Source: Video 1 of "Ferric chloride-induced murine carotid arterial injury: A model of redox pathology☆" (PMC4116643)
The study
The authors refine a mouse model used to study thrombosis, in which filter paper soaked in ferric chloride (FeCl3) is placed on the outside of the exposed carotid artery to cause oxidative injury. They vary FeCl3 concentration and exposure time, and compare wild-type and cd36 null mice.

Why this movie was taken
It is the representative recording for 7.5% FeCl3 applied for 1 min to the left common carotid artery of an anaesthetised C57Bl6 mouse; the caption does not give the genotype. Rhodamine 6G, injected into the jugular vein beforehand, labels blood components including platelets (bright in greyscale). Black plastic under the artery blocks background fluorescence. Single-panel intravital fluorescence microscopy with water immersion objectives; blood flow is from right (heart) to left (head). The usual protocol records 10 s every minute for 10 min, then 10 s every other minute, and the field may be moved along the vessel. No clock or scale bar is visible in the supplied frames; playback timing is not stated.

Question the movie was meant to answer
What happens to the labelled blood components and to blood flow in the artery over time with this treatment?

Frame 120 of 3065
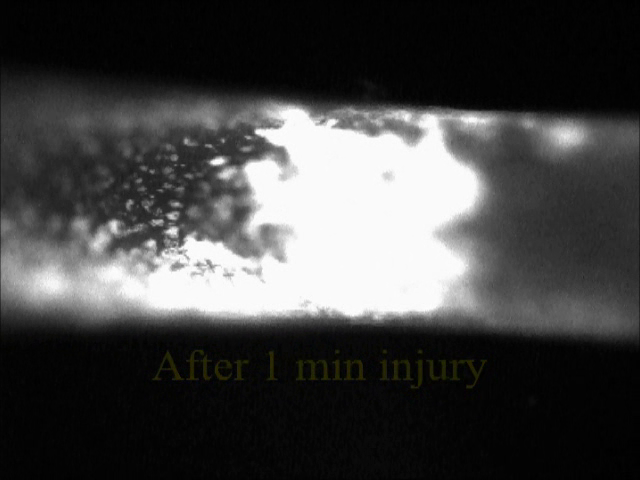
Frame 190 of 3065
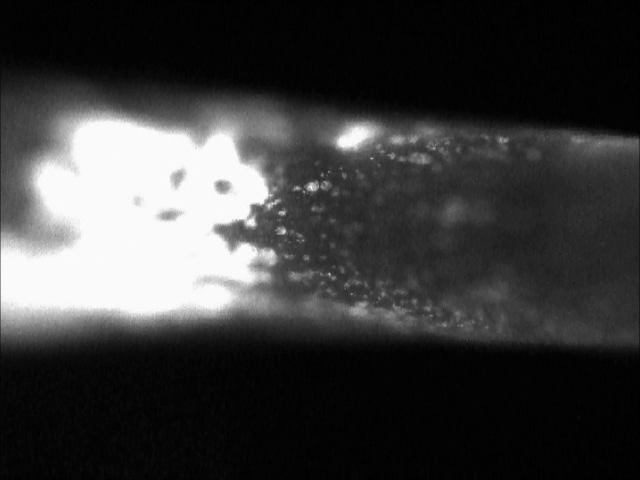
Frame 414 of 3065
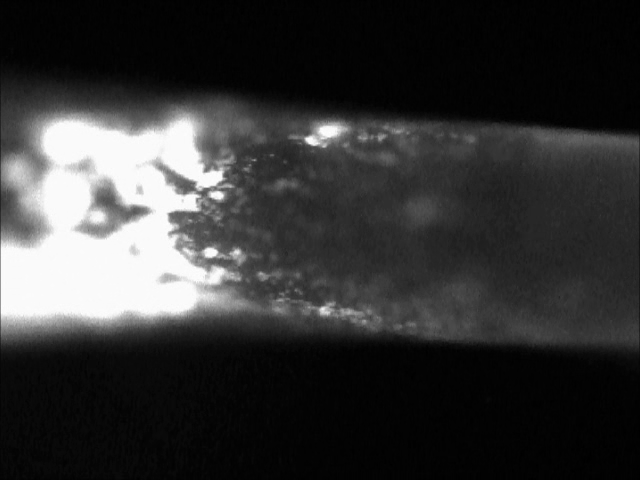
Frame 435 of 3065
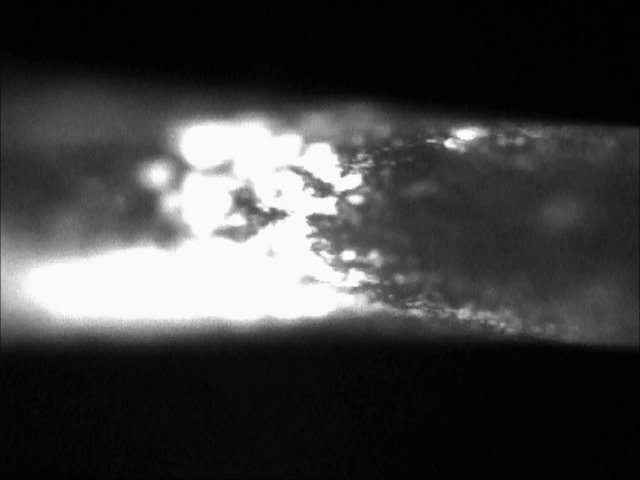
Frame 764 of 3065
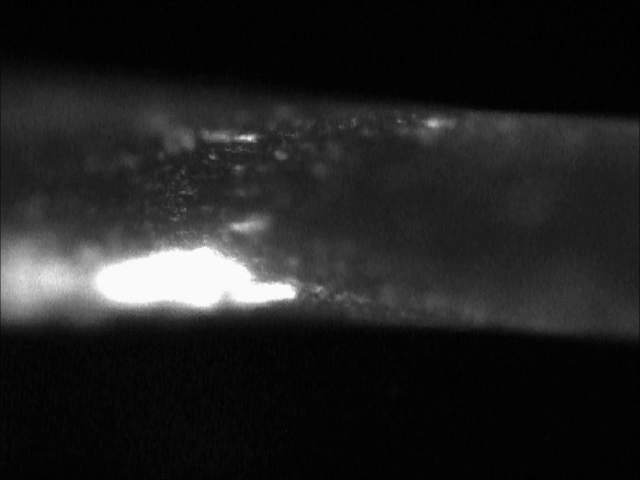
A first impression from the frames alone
Two successive thrombi with different structure and durability on the same injured wall. Seen: the first thrombus is already large in the first post-injury view. It is lobed and gap-ridden (frames 190-438), and most of it is gone by 2 min. The second appears after a minimum at 3 min, has smooth, nearly gap-free contours and holds. Known: other FeCl3 work has proposed an early, partly charge- or red-cell-driven aggregation of blood components by ferric ions, distinct from later platelet and thrombin biology. Inference: the first mass may be a weak aggregate formed at the height of iron exposure, possibly under flow disturbed by the filter paper. The second may be the true integrin- and fibrin-stabilised thrombus. Higher signal and saturation could hide gaps in the second, and a simple failure of early fibrin support is the main alternative. If the two differ in mechanism, time to first thrombus and time to occlusion would measure different things.

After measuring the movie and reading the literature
Early clot washes away; durable clot regrows there
In one film of one mouse artery injured briefly with iron, a large early clot is mostly gone a minute later and a longer-lasting clot builds at the same place, as the authors already report; the early clot also looks more gapped, but focus and overexposure prevent a fair comparison and nothing in the film tests whether the two form by different mechanisms.

What this film cannot show comes first. It has no labels for platelets, fibrin or red cells, no inhibitor, no sham paper and no unsaturated exposure, and it is cut between minutes. Any claim about two mechanisms is untested, and everything below is one event in one mouse (1 of 1 movie).

Ferric chloride on the outside of an artery injures the wall, and platelets pile up on it. The first reader saw an early, porous clot that is lost and a later, smooth clot that holds.

Loss and rebuilding are real. In stitched panoramas the saturated area falls from 34,689 px at 1 min to 8,050 at 2 min and 4,534 at 3 min, then returns to 31,764 at 4 min. The order holds at three thresholds. The part projecting across the vessel vanishes, having shrunk by about a third within the first recording. A base on the lower wall survives, inside the footprint of both clots, which share nearly the same upstream edge. The second clot therefore looks like regrowth over a surviving base. Detachment and regrowth themselves fall across cuts and are inferred.

The texture contrast is partly supported. In one and the same clot the gap measure swings between 0.17 and 0.01 as focus shifts, and blur with extra gain erases it. The first clot's lower wall is also as smooth as the second late in the first recording. Yet among sharp-edged frames only, its upper part is still more gapped (0.17-0.29) than the second clot's (0.035-0.143 at 4 min, 0.004-0.078 at 5 min), and its lower core reaches 0.080 against at most 0.009. Focus alone does not remove the contrast. The patches compared differ and both clots are clipped, so a thicker second clot could be hiding gaps.

The paper reports the sequence in its text and in the movie captions. In Figure 2 the 2 min dip is visible in 2 of 8 rows (wild type, 5% and 7.5%) and in neither 10% row; Figure 4 shows none clearly. Figures 1 and 3 and the graphical abstract add nothing on this point. The nearest independent paper describes unstable initial thrombi partly washed away and stabilised by disturbed flow.

The best account is ordinary early platelet-thrombus instability, then consolidation (about 70%). A distinct iron- or charge-driven first aggregate (about 10%) is disfavoured, not excluded, by smaller initial thrombi in cd36 null mice and persistence at 10%. Papers remembered as proposing a two-phase mechanism could not be opened.

New here: only the measured base and footprint, and a tentative texture difference.

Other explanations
1. First mass is mainly an iron- or charge-driven aggregate with a distinct mechanism (about 10%). For: forms by the first recording, when iron exposure is greatest; largely transient; more gapped in sharp-edged frames. Against: cd36 sensitivity; at 10% the early mass persists rather than washing away (Fig. 2D), though stronger wall injury could explain that; strong rhodamine signal, whereas red cells lack the mitochondria that load the dye (established knowledge). None is decisive.

2. The structural contrast is only focus, clipping and position (about 40% that it explains most of the contrast; separate from the durability question, so it can coexist with any mechanism). For: gaps vanish and return with focus in the same mass; gain and blur erase them; the first clot's lower wall is as smooth as the second late in the first scan. Against: the upper part stays at 0.17-0.29 against 0.004-0.143 when only sharp-edged frames are compared. So focus alone is not enough; clipping by a thicker clot remains open.

3. Flow disturbed by the filter paper made a loosely held mass that washed off when flow recovered (about 15%). For: paper was removed before recording; disturbed flow stabilises early thrombi elsewhere. Against: no recording during application. The paper reports no thrombi without FeCl3 but describes no paper-only sham.

4. Field movement or editing created the minimum (<3%). Against: panoramas cover the injured stretch in all 4 scans and the fall holds at 3 thresholds.

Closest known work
Nearest opened: PMC4116643 (the source): same transient-then-stable sequence in text, captions and Fig. 2. Left over: the stitched measurement of the surviving base and shared footprint, and a tentative texture difference.

PMC7674309 (opened), the nearest independent paper: 20% FeCl3, rhodamine 6G, mouse carotid; 'initially formed thrombi were unstable and parts of them were usually washed away'; with LECA ligation thrombi stabilise, enlarge from 3-4 min and usually fill the segment within 5 min. Same phenomenon plus a flow manipulation; no texture comparison in the passages read.

PMC2853564 (opened): P2Y12 block gave smaller thrombi and 4-5-fold more emboli. Differs: ruptured plaque and collagen flow, not FeCl3.

PMC13675921 (opened): review; FeCl3 denudes endothelium, promotes aggregation of intravascular proteins and yields platelet- and VWF-rich thrombi.

PMC3356278 (opened): only a reference title matched; no use here.

Leads from memory, not opened: two-phase FeCl3 microfluidic work (Ciciliano et al., Blood 2015), red-cell onset work (Barr et al., Blood 2013), the same group's JoVE protocol (Li et al., 2016). Title searches did not return them and two guessed ids were not in the collection.

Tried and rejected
My first-draft claim that focus and position explain most of the texture difference was narrowed after a sharpness-matched comparison went partly against it. Whole-frame hole fraction as a porosity measure: rejected, focus-dependent in one and the same mass. Single-frame areas: rejected because the stage pans; replaced by panoramas. Field shift as the cause of the minimum: rejected. Literature searches on red-cell and charge mechanisms returned no directly relevant open paper.

